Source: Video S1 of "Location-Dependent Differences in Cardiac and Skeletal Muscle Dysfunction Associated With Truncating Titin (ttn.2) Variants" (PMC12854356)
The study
The authors made six zebrafish lines, each with a variant predicted to cut the titin protein short at a different place along its length, and compared heart and skeletal muscle in embryos and adults. Titin is a giant protein of the muscle sarcomere. Zebrafish have a second titin gene, ttn.1, which is intact in these lines.

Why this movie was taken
The file has no caption. It is the only video listed and is cited where the text describes e232 larvae at 5 days post-fertilization (dpf). The e232 variant lies in exon 232, upstream of the titin kinase domain and M-band, near the C-terminal end. The view is a single panel of several whole larvae in a dish, in plain brightfield with no fluorescent marker. No labels, clock or scale bar are seen in the frames supplied. Not stated: which larvae are homozygous mutants (e232−/−) and which, if any, are siblings; whether they are touched; the frame rate; and the exact age (probably 5 dpf).

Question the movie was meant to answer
What do the larvae look like, and how, if at all, does each one move?

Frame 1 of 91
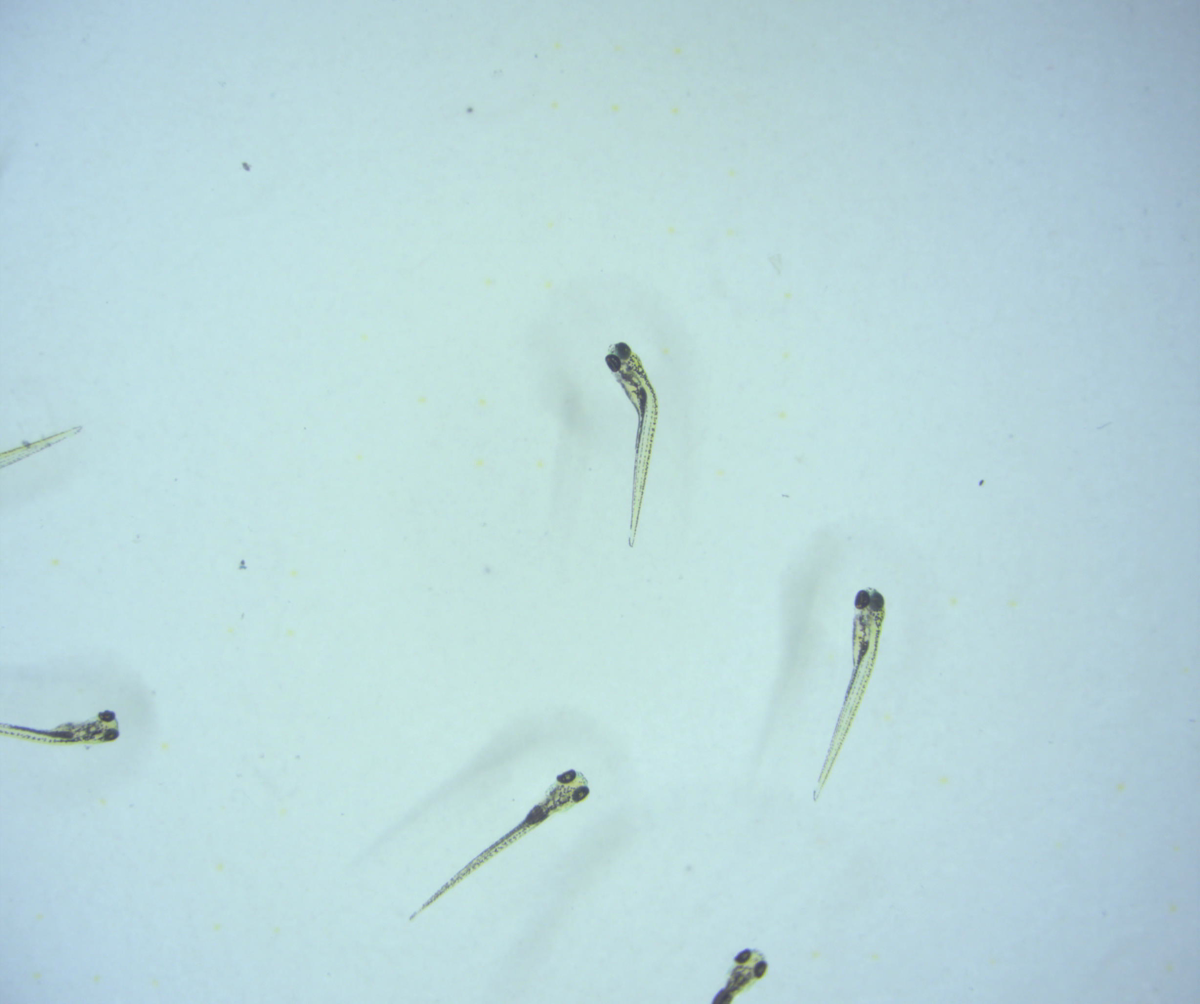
These zebrafish larvae move with blocks of striated muscle along the trunk and tail: motor neurons excite the two sides in alternation, and the shortening sarcomeres bend the body into a swimming wave. Titin spans each half-sarcomere from Z-disc to M-band, acting as a spring and helping keep the thick filaments centred. The e232 variant is predicted to remove titin's C-terminal end, including the kinase and M-band regions, so the movie asks whether muscle lacking that anchorage can still drive movement. Intact ttn.1 could partly compensate.

Six larvae are at least partly in view, with large pigmented eyes and slender, pigmented trunks, consistent with about 5 dpf, so body patterning has gone well. Their postures differ. The uppermost larva bends sharply just behind the head and shows its flank, as if rolled; its neighbour is partly rolled and gently curved; the one lower down lies almost straight, with its eyes symmetrically placed as in an upright fish. The bend could be an active contraction caught mid-stroke or a fixed curvature from weak or abnormal muscle, and rolling could reflect poor balance, an uninflated swim bladder or weakness. One frame cannot separate these, and posture alone does not reveal genotype.

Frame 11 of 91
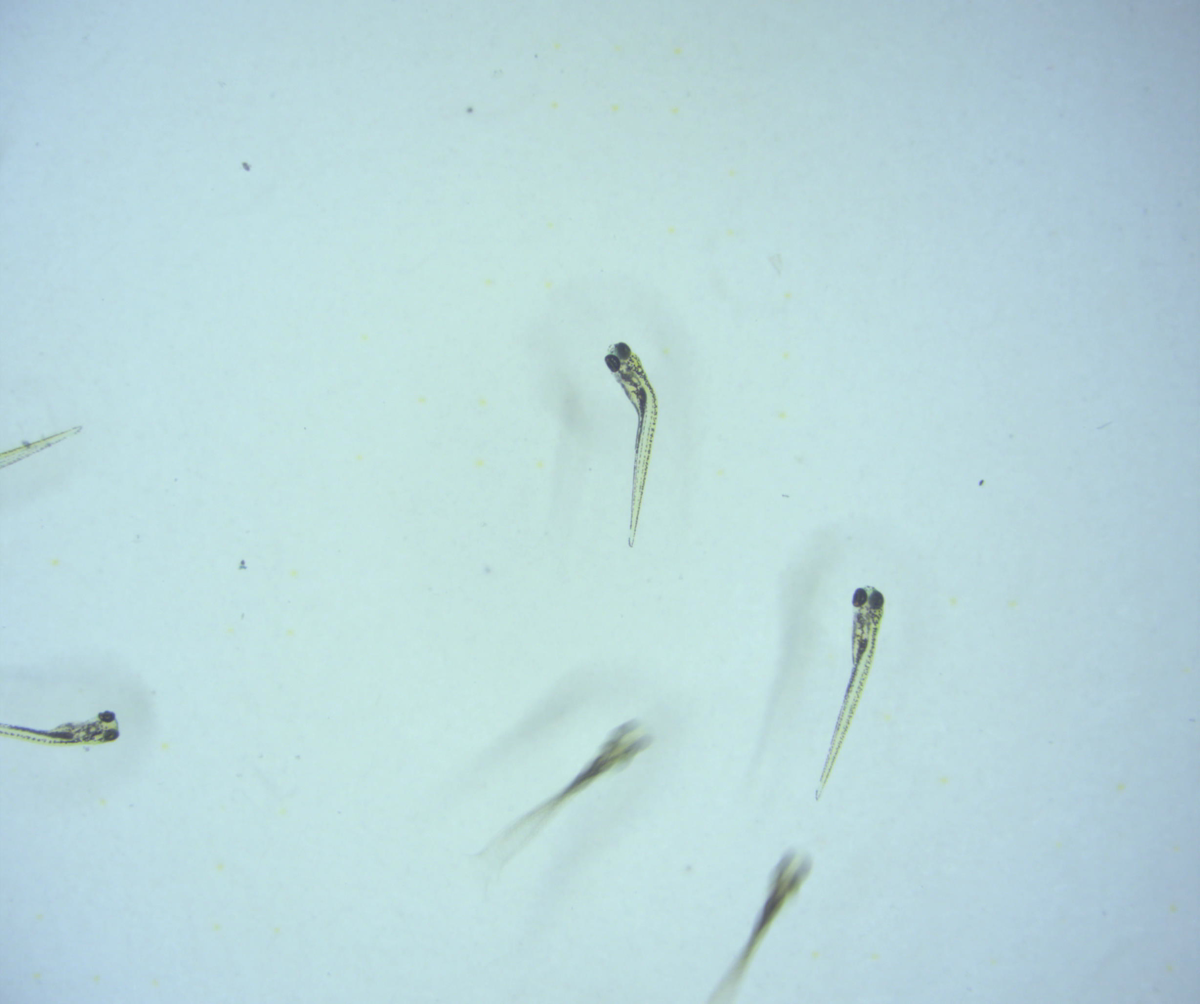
Two larvae fire their trunk muscles and swim, while a third changes posture without swimming. The upright, straight larva and the one just below it, also upright, hold nearly still through frame 9, then by frame 11 each has driven forward along its own axis by roughly 0.4 body length. Their heads and tails are smeared, and the straight larva's tail fans out sideways, as expected if left and right myotomes alternate faster than the exposure. In these two, motor circuits, excitation and sarcomere shortening clearly work. Their near-simultaneous start suggests a shared trigger, perhaps vibration sensed by the ear or lateral line, but no stimulus is visible and coincidence is possible.

The rolled larva rotates partway toward upright. Its two eyes overlap through frame 5; by frame 6 they are separate and the pigment rows along its back come into view, with hardly any advance. The turn precedes the swimmers' start, so their wake did not cause it; weak postural muscle or fin action, or passive settling, could. The sharply bent larva keeps the same curve throughout, so the bend is a held posture, not a swimming stroke caught midway. With genotypes unstated, linking any of this to titin loss remains a guess.

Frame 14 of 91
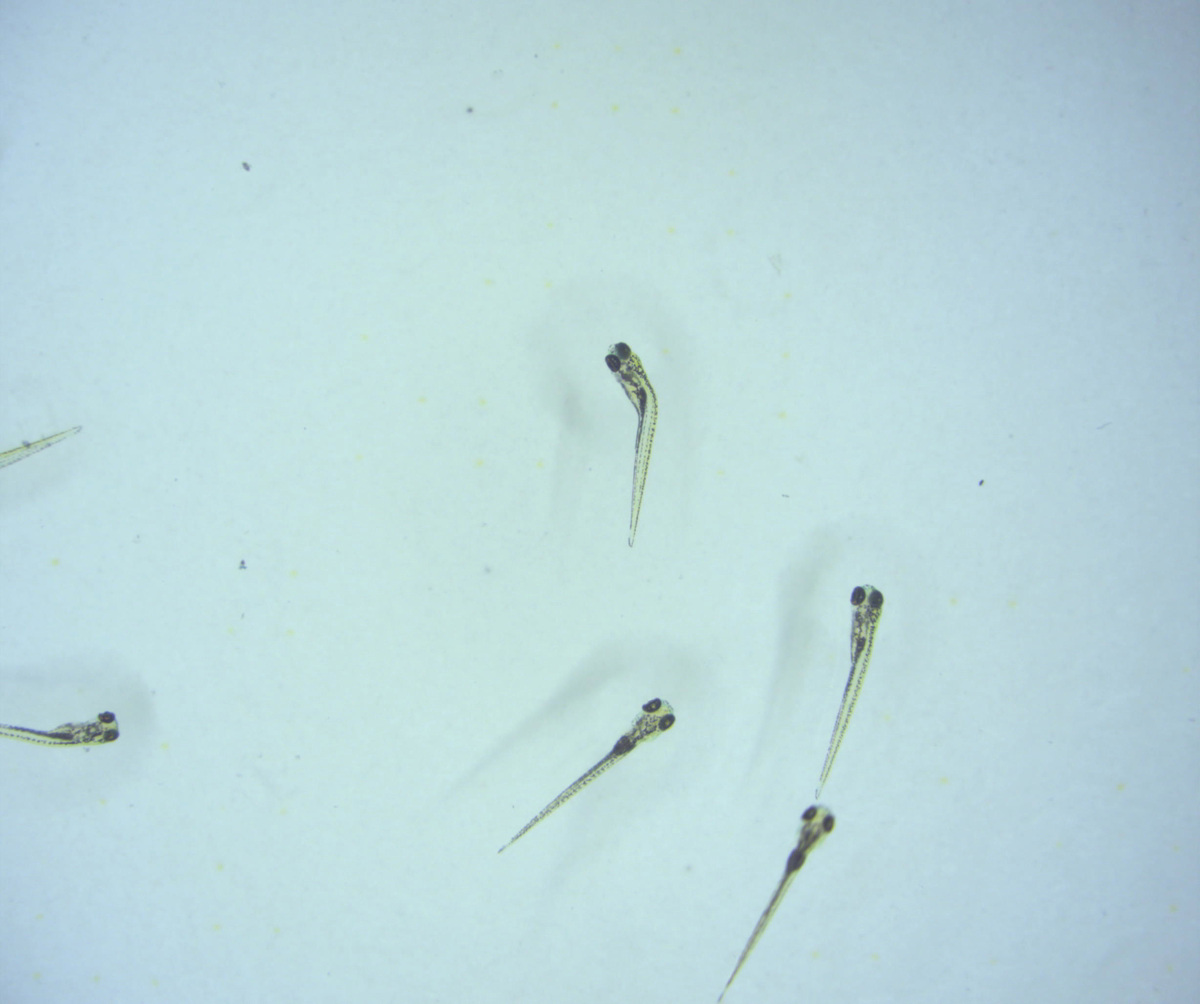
The two swimmers switch off their tail beat and coast to a stop, completing a short bout. By frame 12 both hold their bodies straight with no sideways fanning of the tail. The upper one has almost halted by frame 13, while the lower still slides forward in shrinking steps through frame 14, as expected of a rigid body slowed by water drag once spinal motor drive stops and the myotomes relax. This burst-and-glide pattern is typical of zebrafish larvae around this age.

Both finish upright, so their posture survives the effort; the dark, rounded patch behind each head is probably an inflated, pigmented swim bladder, which would aid buoyancy. The partly rolled larva stays put even as the lower swimmer comes to its tail tip, and the bent larva keeps its curve. Neither stillness proves paralysis, since no deliberate touch is seen, but the contrast between larvae has sharpened.

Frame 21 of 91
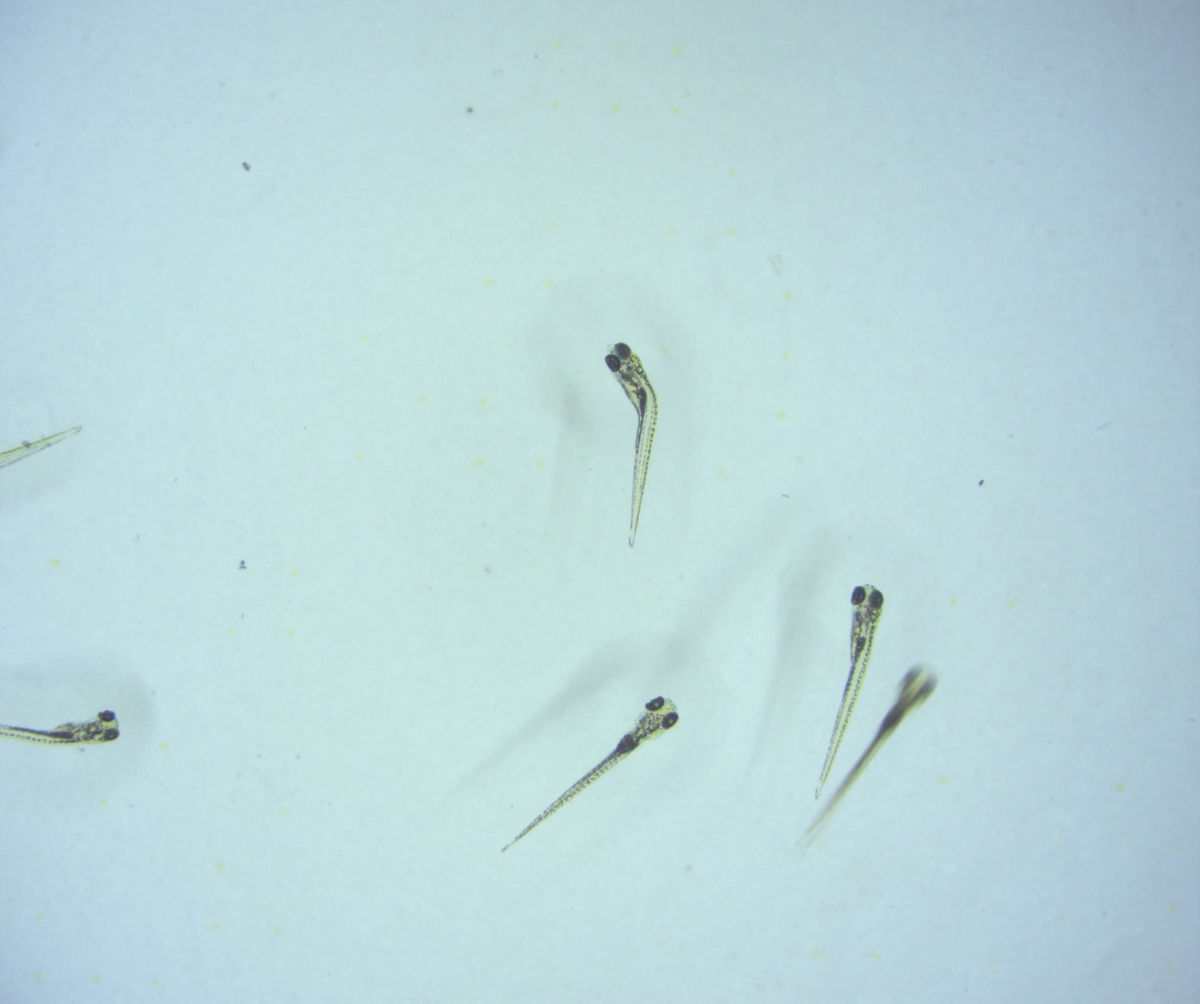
The lower swimmer restarts its spinal swimming circuit while every other larva stays silent. It was still drifting slowly toward its rolled neighbour's tail tip through frame 17, so my "stop" came a little early. By frame 19 its head and tail smear sideways as left and right myotomes alternate, and by frame 21 the fan has collapsed to a straight streak, so it is probably gliding again. It gains most of a body length, veering slightly to pass alongside the neighbour. Its trunk muscle can therefore power a second bout soon after the first.

A solo start weakens the case for a shared trigger; spontaneous drive or sensing the neighbour could explain it. Its shadow falls farther away than the neighbours' do, suggesting it swims higher in the water, so contact is uncertain. The rolled larva does not react to this close pass, nor does the bent one move. Weakness or unresponsiveness remains possible, but the pass may simply have been too weak a stimulus.

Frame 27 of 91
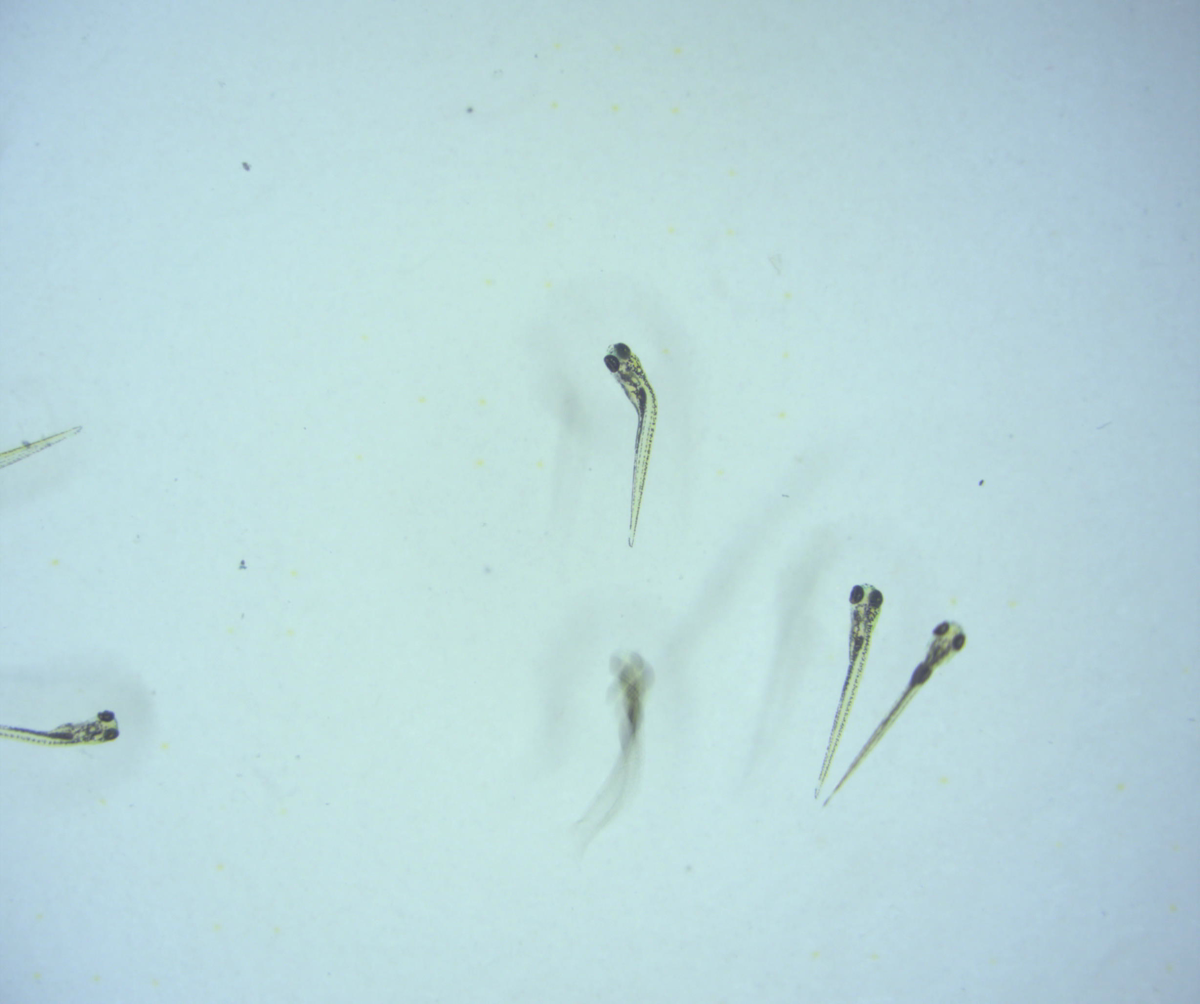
The upper swimmer ends a rest by firing its trunk muscle unevenly, turning as it starts a new bout. It lies still and straight through frame 26. By frame 27 its head has swung roughly 40 degrees toward the bent larva, while its curved trunk and tail smear through several positions. The earlier bouts ran mostly forward; a turn like this probably needs one side's myotomes to contract harder or longer than the other's before alternation resumes. Since it happens within one frame interval, a routine turn cannot be told from a startle-type bend.

The lower swimmer confirms the suspected glide: it holds its body straight and upright and slides forward in shrinking steps, nearly stopped by frame 26. The two swimmers now start independently, which favours spontaneous drive over a shared stimulus. The bent and rolled larvae remain motionless, the rolled one even with a fish parked beside it, but rest and weakness still look alike here.

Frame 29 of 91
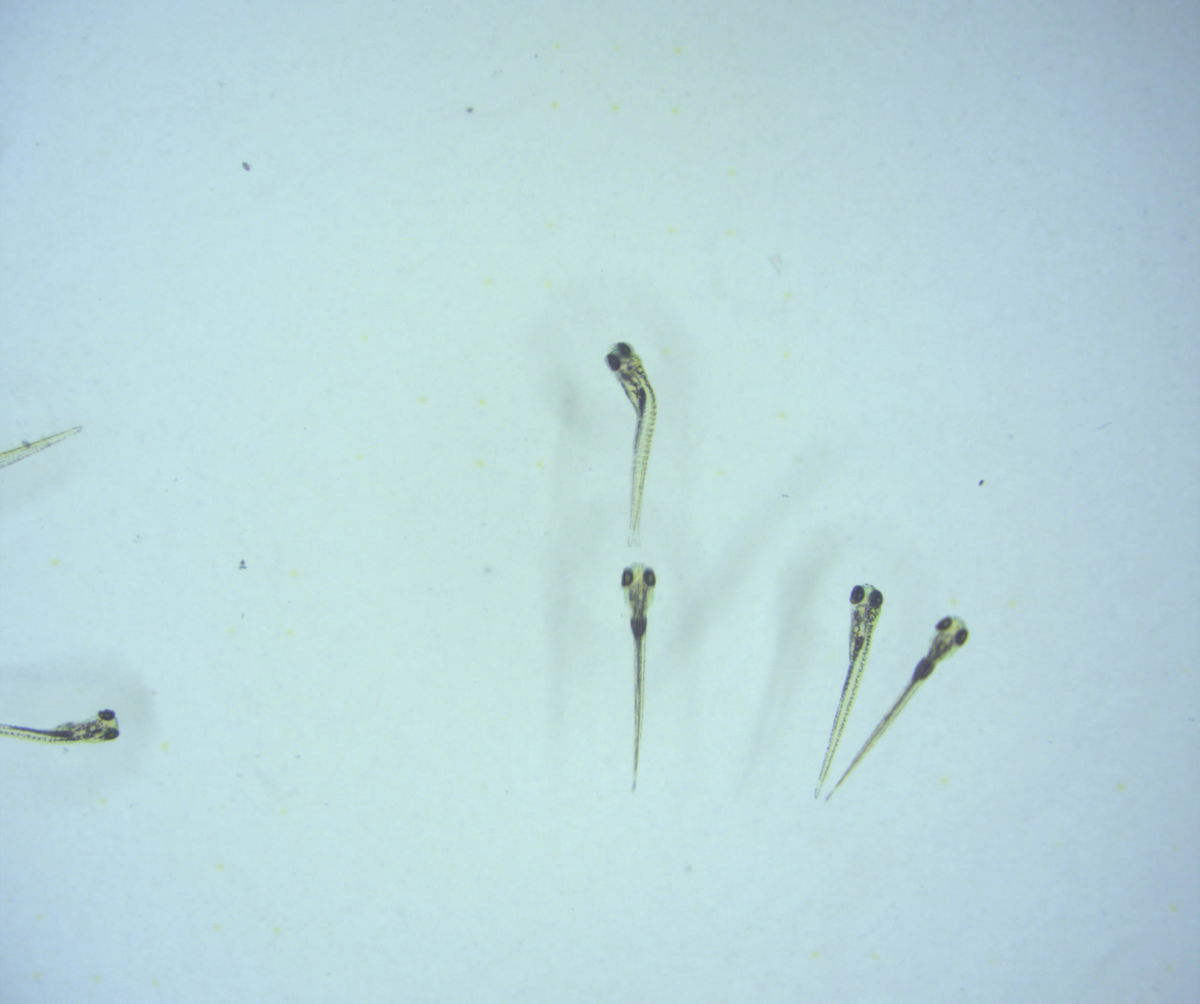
The upper swimmer turns its reorienting bend into a forward bout, then stops driving its tail. In frame 28 its tail tip smears to both sides about a straight axis, so left and right myotomes are alternating again after the uneven turn. By frame 29 it lies straight and upright with its snout just short of the bent larva's tail, and its shrinking advance suggests a glide.

The bent larva now shows its first movement: its hind trunk and tail blur in frame 29, and the tip appears twice, while the head and the bend behind it hold almost still. Water pushed ahead by the arriving swimmer could sway the tail passively; alternatively, that flow or a light contact could trigger a weak active twitch through touch or lateral-line sensing. If the tail keeps beating once the water settles, muscle is the likelier source. The rolled larva stays motionless.

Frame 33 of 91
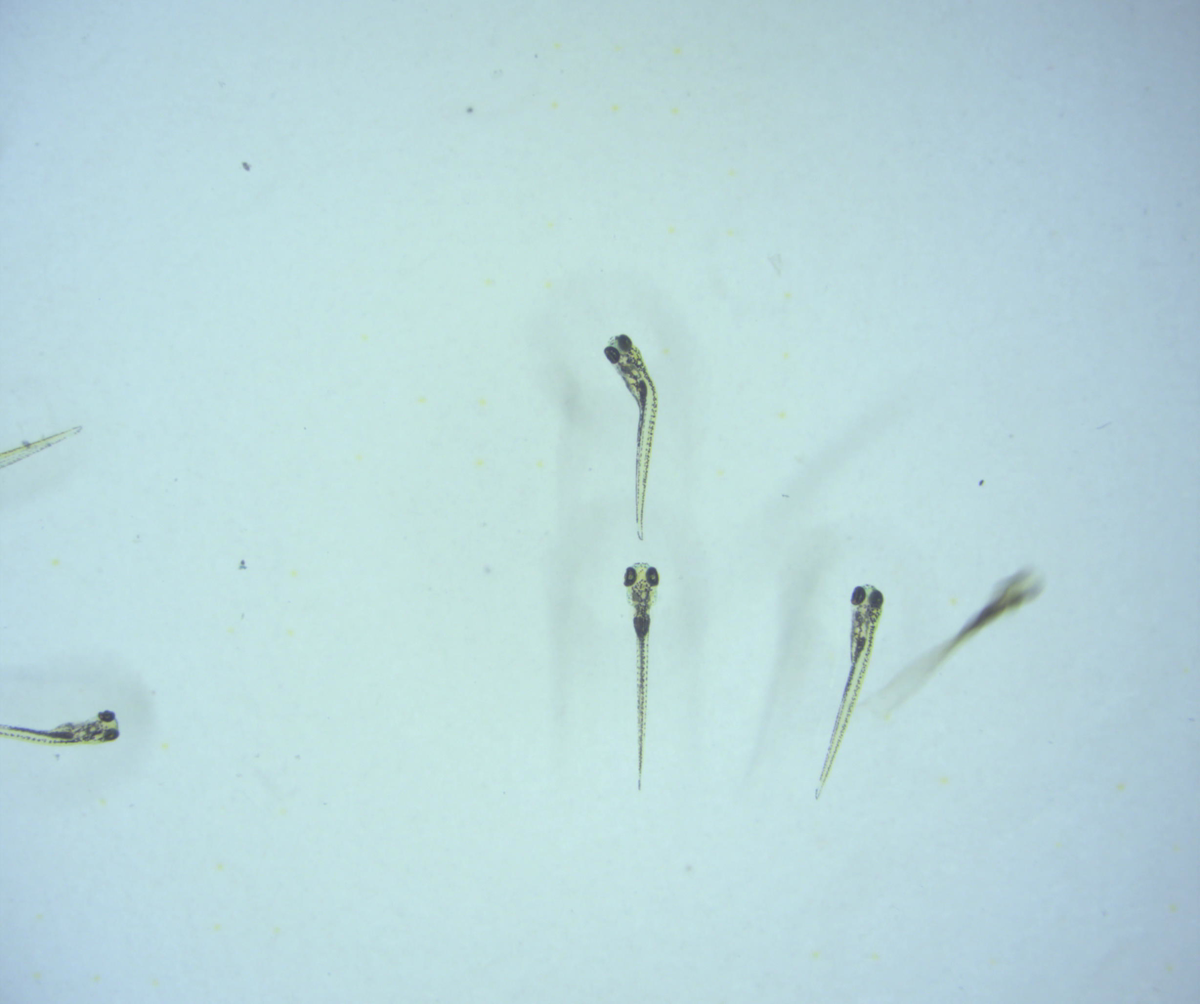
The bent larva probably contracts its own trunk muscle, weakly, while the lower swimmer launches a third strong bout. In frame 30 the bent larva blurs from head to tail and its tail smears through several positions, although the fish behind it has almost halted. By frame 31 it is sharp again, with the tail tip curled to one side; over the next frames that curl relaxes. It has moved headward by only about 0.04 body length, and the bend behind the head is unchanged. Stronger movement after the neighbour has stopped favours active myotomes over passive sway, though water already set moving could have contributed.

The lower swimmer rests straight through frame 31, then in frame 32 its head smears and its tail sweeps broadly to the side facing the rolled neighbour. By frame 33 it has advanced roughly 0.4 body length and veered about 15 degrees away, so large opening strokes probably also steer, and its muscle still answers spinal drive after repeated effort. The rolled larva does not shift even with that tail sweeping close to its trunk; it may be less responsive or sit deeper in the water. The upper swimmer rests upright behind the bent larva.

